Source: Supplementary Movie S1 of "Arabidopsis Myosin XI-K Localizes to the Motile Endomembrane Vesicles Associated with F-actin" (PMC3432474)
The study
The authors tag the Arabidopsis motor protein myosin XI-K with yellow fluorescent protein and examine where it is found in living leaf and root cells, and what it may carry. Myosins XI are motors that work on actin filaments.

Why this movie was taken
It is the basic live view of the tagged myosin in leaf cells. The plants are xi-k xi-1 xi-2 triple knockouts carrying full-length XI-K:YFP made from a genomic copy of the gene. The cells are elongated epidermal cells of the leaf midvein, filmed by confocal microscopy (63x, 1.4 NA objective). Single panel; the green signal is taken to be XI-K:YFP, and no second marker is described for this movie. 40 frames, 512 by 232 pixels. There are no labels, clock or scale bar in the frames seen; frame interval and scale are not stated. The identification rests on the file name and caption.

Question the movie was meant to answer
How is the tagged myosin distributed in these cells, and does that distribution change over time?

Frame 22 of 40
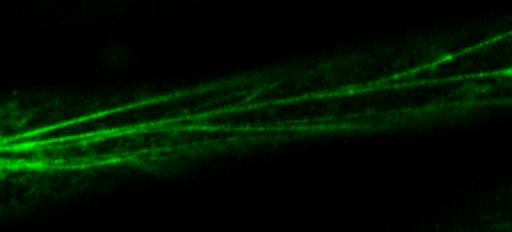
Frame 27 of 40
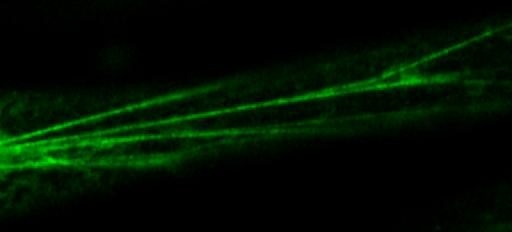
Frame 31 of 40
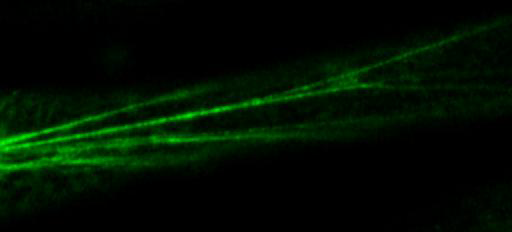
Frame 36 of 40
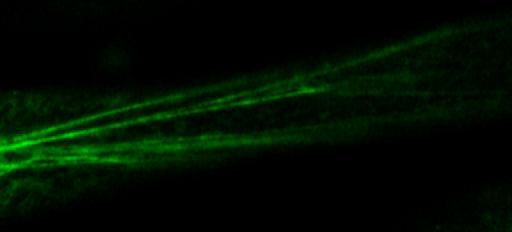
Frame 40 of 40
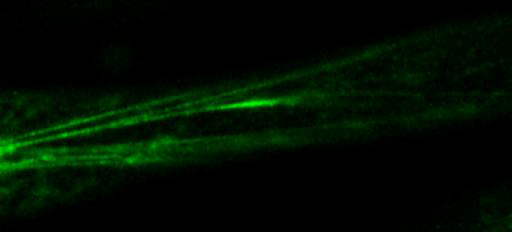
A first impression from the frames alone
A bundle junction travels along the cell with a motor-rich web, slowing as the web dissolves. Frames show: once the mass reaches the fork, fork and web move together toward the convergence in fairly even steps, then in smaller steps around 33-36 as the web thins to a bright tip; arms outside the fork stay straight. Inference: the loss of speed alongside the loss of motor-rich material suggests the material drives or wedges open the junction, rather than merely sitting there. Motor-driven unzipping of actin bundles by cargo would be a little-described way to remodel tracks. Streaming pushing a cytoplasmic web between two strands is the main alternative.

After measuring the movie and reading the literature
Splitting strands run ahead of a bright patch
In one event in one leaf cell, two myosin-lined strands come apart like a zip while a bright patch bridging them follows behind; both slow later, but the movie cannot show that the patch drives the split.

Plant leaf cells carry cytoplasm in thin strands running through and around a large vacuole; actin bundles are the tracks and myosin XI the motor. Here two strands that meet in a Y come apart while a bright web of tagged myosin XI-K moves the same way. The first reader proposed that fork and web move together and slow together as the web dissolves, so the web may drive the split.

What cannot be tested comes first: this is one event in one cell, in one plane, without an actin marker. None of the three other movies opened gives a comparable fork, and no web-free fork in this movie could be tracked reliably. Cause is untested.

Fork and web are real; drift, saturation and repeated frames do not explain them. The strands part ahead of the web in 13 of 13 frames, by each of four ways of placing the split. The lead grows between frames 28 and 36, then shrinks. Both features slow after frame 32: the web by nearly half, the fork by 17-39% depending on the measure. That part of the first reader's account holds, and it corrects my own first draft.

The rest holds less well. The web spreads more than it dissolves: peak brightness falls, but the bleaching-corrected total stays roughly level to frame 37. The bright tip at the end is a second mass. Speed shows no positive relation to total web signal. In frames 28-36 two of four fork measures do follow peak brightness (rho 0.81 and 0.85, 8 steps), which favours the reader, but both simply decline with time, and the relation nearly vanishes once time is removed (0.03 and 0.19). The arms do not both stay straight: the upper one swings, and by eye the lower one is bent where the web sits.

The simplest account, about 60% likely, is sideways separation of two strands with a streaming, probably ER-rich, mass bridging them as it passes. That fits the paper's overlap of XI-K with actin and ER. A driving role for the web (about 15%) is not excluded: the split stays parked until the web comes close, then both run at similar speeds for four steps.

The paper uses the movie only to show motile bodies on tracks. Bundling, unbundling and myosin-dependent sliding are already in print, as is streaming driven by myosin-carried membranes. What remains new is the description of this one fork. Two-colour z-stacks of XI-K:YFP and LifeAct over many forks, with and without webs, would decide it.

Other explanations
1. Motor-rich web drives or wedges open the fork, about 0.15. For: onset near frame 28, shared slowing, rho 0.81-0.85 with peak brightness for two of four apex measures in 28-36. Against: the split opens ahead of the web in every frame; total web signal does not fall with speed; the peak relation is not separable from time (partial 0.03-0.19). Not excluded. 2. Web as a travelling link that tethers the strands, about 0.15, compatible with the best explanation: the lower strand is bent at the web and falls away beyond it. Against: strands also separate ahead of it, and the bend could not be measured automatically. 3. Strands at different depths overlapping in projection, or a focus change, about 0.25 as a contributor: untestable in one plane; distal strands dim and blur late. 4. Stage drift or whole-cell movement: rejected. 5. Bleaching or spreading explaining the apparent loss of web: largely supported, integrated normalised signal holds to frame 37. These are not all mutually exclusive.

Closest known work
Nearest opened: PMC3426786 (passages), a review: bundles form by catch and zipper, and bundling, unbundling and myosin-dependent sliding were suggested to remodel the cortical network (citing Smertenko 2010, not opened). Same: strands joining and parting, with myosin. Left as new: only the description of one fork with a trailing motor-rich web. PMC4591342 (passages): myosin-driven MyoB compartment moves along actin bundles and entrains cytosol; same kind of motor-rich stream, no fork tracking in the passages read. PMC2504477 (passages): MYA2 head-neck fusion marks actin used for fast organelle motion; nothing on splitting in the passages read. PMC12329210 (one passage): not informative. PMC6615854 (abstract only, not opened): simulated motor-driven reshaping of actin bundles. Searches covered the openly licensed literature only.

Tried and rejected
My own earlier claim that the apex keeps its speed when the web slows: withdrawn, it rested on one apex threshold and a few steps. Unconstrained two-Gaussian separation fits locked onto neighbouring strands, replaced by ridge tracking checked by overlay. Automated bend-vertex fit sat on its parameter limits from frame 29. Tracking of a web-free side branch as internal control was noisy, so there is no usable web-free fork to compare. First correlation run gave undefined values from a missing first point, rerun in checks.

